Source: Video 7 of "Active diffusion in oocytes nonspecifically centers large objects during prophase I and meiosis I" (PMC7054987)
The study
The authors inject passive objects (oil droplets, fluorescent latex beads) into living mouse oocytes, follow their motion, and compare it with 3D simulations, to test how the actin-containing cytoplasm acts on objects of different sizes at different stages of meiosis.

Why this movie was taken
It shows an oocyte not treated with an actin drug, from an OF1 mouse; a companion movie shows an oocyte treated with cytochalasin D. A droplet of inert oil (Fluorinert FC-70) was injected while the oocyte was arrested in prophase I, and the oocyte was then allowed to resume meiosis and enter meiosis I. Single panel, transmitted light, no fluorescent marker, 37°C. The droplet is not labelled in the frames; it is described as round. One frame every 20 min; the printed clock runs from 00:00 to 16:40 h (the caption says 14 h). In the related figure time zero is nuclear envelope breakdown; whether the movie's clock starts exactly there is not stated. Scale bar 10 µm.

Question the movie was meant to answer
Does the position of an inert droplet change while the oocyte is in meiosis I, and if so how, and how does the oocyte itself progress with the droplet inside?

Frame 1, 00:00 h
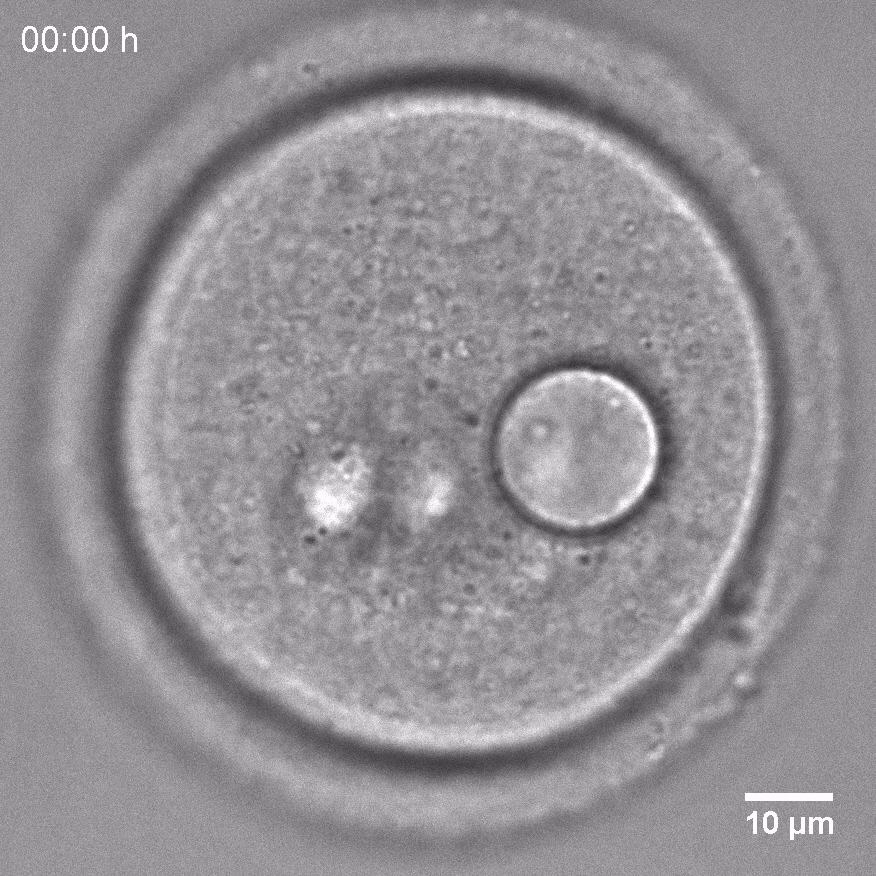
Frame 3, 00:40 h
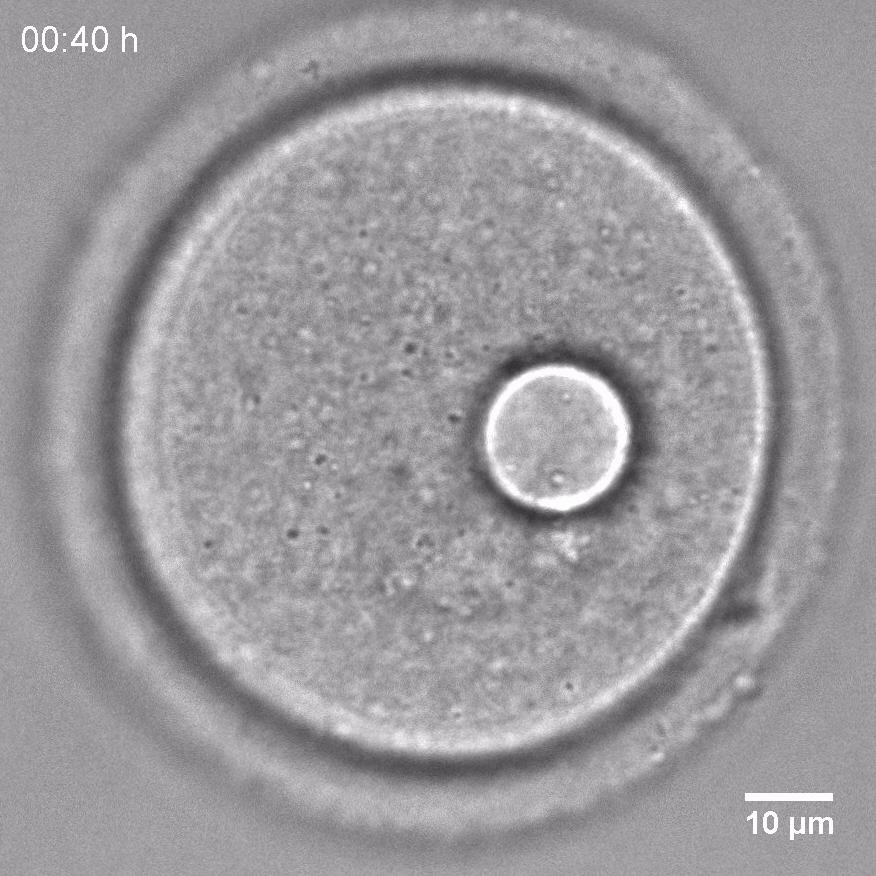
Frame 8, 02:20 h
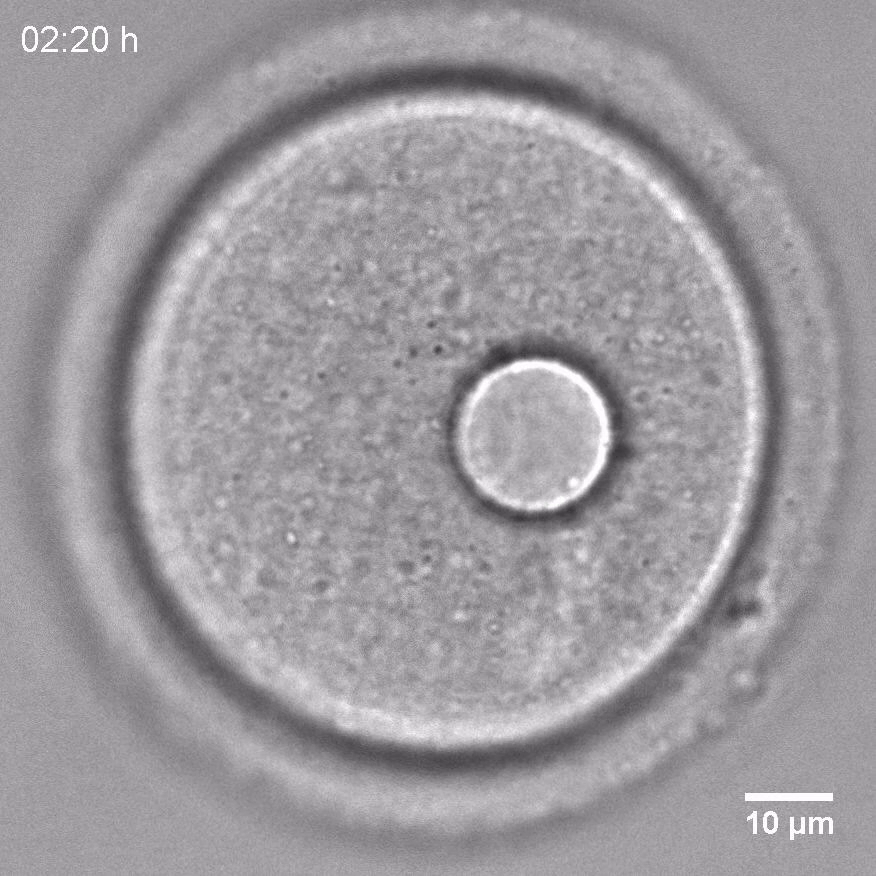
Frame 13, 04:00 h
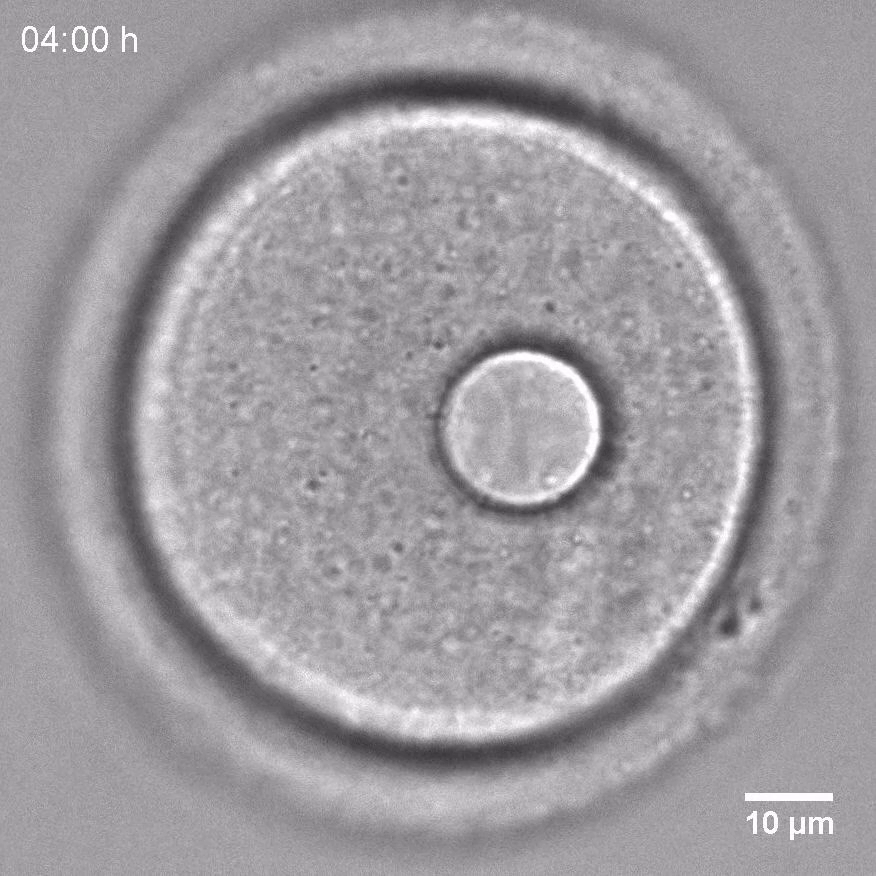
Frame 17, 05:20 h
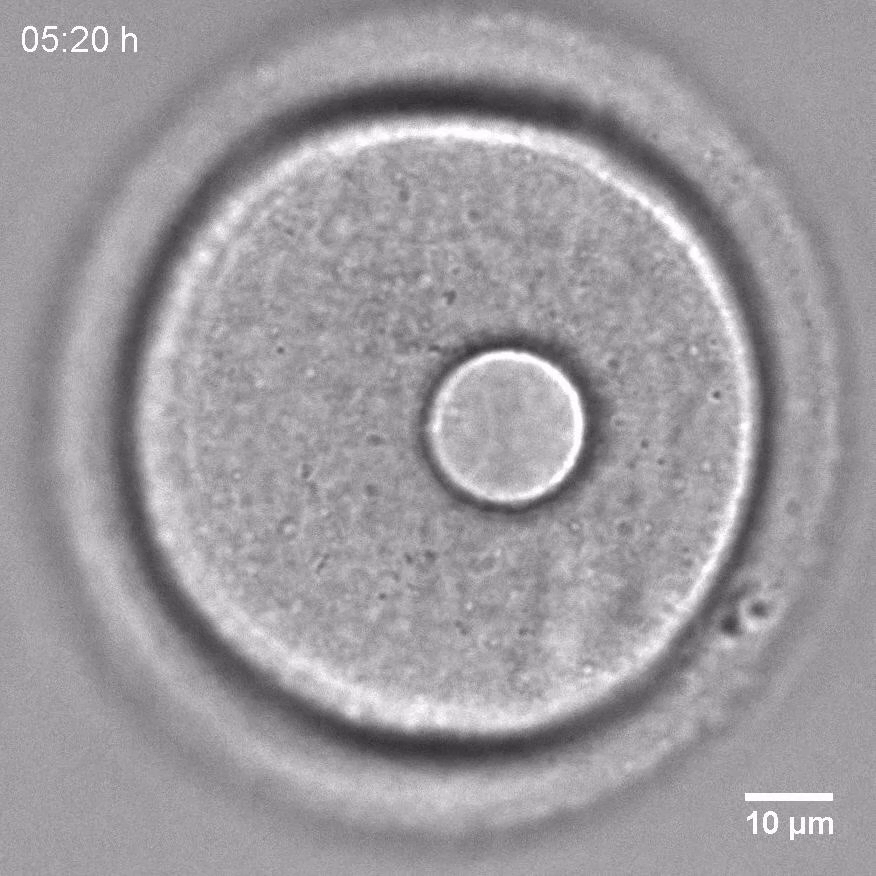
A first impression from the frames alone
Inert droplet is carried about 11 µm toward the oocyte's middle in uneven steps, well before division. Seen: the droplet goes from about 15.5 µm off-centre to about 4 µm by 07:40, with fast, slow and stalled stretches but a consistent direction, hours before any polar body. Inference: the cytoplasm still exerts a size-blind centring force on passive objects at a stage when the cell's own spindle must leave the centre, so the spindle would need a way to escape or overcome that force. The actin basis comes only from comparison with one cytochalasin D oocyte.

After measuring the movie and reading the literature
Oil drop drifts to the egg cell's middle
In this one maturing mouse egg cell an injected oil drop drifts about 11 µm toward the middle before the cell divides, while a drop in one egg cell with its actin disrupted barely moves, which is the result the authors themselves report (11 of 12 drops).

A mouse oocyte keeps its nucleus in the middle and later sends its spindle to the edge, using many of the same actin proteins. This movie asks what happens to an inert oil drop during that switch.

Some tests the inference needs cannot be run here: depth was not recorded, and neither spindle nor chromosomes are labelled. So the drop's path is seen only in the image plane, and the spindle's opposite motion is taken from the paper.

In the one untreated meiosis I oocyte, the first reader's observation holds. The drop goes from 15.5 to 4.3 µm off-centre by 07:40, with 21 of 23 steps inward. Changing the definition of the centre makes no difference, the zona hardly moves, and cell narrowing explains at most 0.6 µm. The drop moves at 3.6 µm/h in the first hour, then creeps at a nearly constant 1.1 µm/h. The 'stalls' are single frames within jitter. It levels off about 4 µm short of the centre.

The other two movies point to actin. One prophase I drop travels from 27.6 to 3.2 µm. One cytochalasin D drop moves only from 16.5 to 15.3 µm in about the same time, although it creeps on to 14.1 µm by the end. Sinking of the dense oil is unlikely to explain the whole path, but may contribute to the first hour, when focus changes. Speed does not clearly rise with distance from the centre.

The paper already reports this. Its title, abstract and Fig. 5 describe it, with 11 of 12 drops centred and 13 treated oocytes as control, and it draws the same conclusion about the spindle. 'Size-blind' does not follow from one drop, and Fig. S4 shows no inward bias below 1 µm.

One detail about timing remains, and it cuts both ways. Fig. 5A's NEBD panel matches movie clock 02:20, by eye-read coordinates. On that clock 47% of the approach came before NEBD. But bright spots in the presumed nuclear region disappear between frames 1 and 2 with almost no change in sharpness, suggesting that NEBD came earlier. The share of the drift that belongs to prophase is therefore unknown, from almost none to about half. The early fast leg could reflect stronger centring before meiosis resumes, settling after injection, or vertical motion; one cell cannot tell them apart. The finding is real and is the paper's own main result.

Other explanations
Stage drift or mis-registration: zona shifts 0-3 px to frame 24 while the droplet moves about 98 px; under 1%. Cell shape change: at most 0.6 of 11 µm; minor part only. Gravity: the oil is 1.9x water and a heavy drop sliding down a curved floor would seem to centre in projection. Against: apparent radius stays 7.8-8.2 µm after frame 8 and the treated drop does not slide. For: radius change in the first 40 min, no depth data. About 5% for the whole motion, about 25% for some part of the first hour. Settling after injection or collapse of the nuclear region, first hour only: about 20%; the spots vanish at the same step as the largest move, 1.59 µm, but the treated cell loses its spots too and moves only 0.25 µm in that step. Bulk cytoplasmic flow instead of a vesicle-activity gradient: not testable with unlabelled granules at 20 min per frame; about 15%.

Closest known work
PMC7054987 (opened; the source) is the nearest: same movie, same result, same actin control, same conclusion that centring coexists with spindle off-centring. It differs only in limiting the effect to objects above a few micrometres. What is left as new: only the clock offset of Fig. 5A. PMC6959240 (opened by word search): formin-2 around the spindle starts spindle migration; no passage on beads or droplets was returned. PMC4725770 (abstract only): F-actin centring in the mouse zygote, not inert objects. PMC7173961 (abstract only): actin centring in artificial cells. Almonacid et al. 2015, cited by the source for nucleus centring, was not found open and not read.

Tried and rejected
The claim that nearly half the drift precedes NEBD, kept in my first draft, is withdrawn as a finding: it holds only on Fig. 5A's clock, and the loss of nuclear spots at frames 1-2 goes against it. Figure matching used coordinates read by eye: panel 0 fits frame 8, 560 min fits frames 36-37, 700 min fits frames 43-44, but 140 min fits frame 14 better than the expected 15. Fig. 5B's first panel also lacks the spots seen in Video 8 frame 1. 'Stalled stretches' rejected. Speed scaling with offset not found. Exponential fit barely better than a line (rms 0.27 against 0.29 µm). The bright patch lower right was dropped as a spindle marker: unlabelled and apart from the polar body site. The coarse hand positions for V3 were replaced by blob tracking.

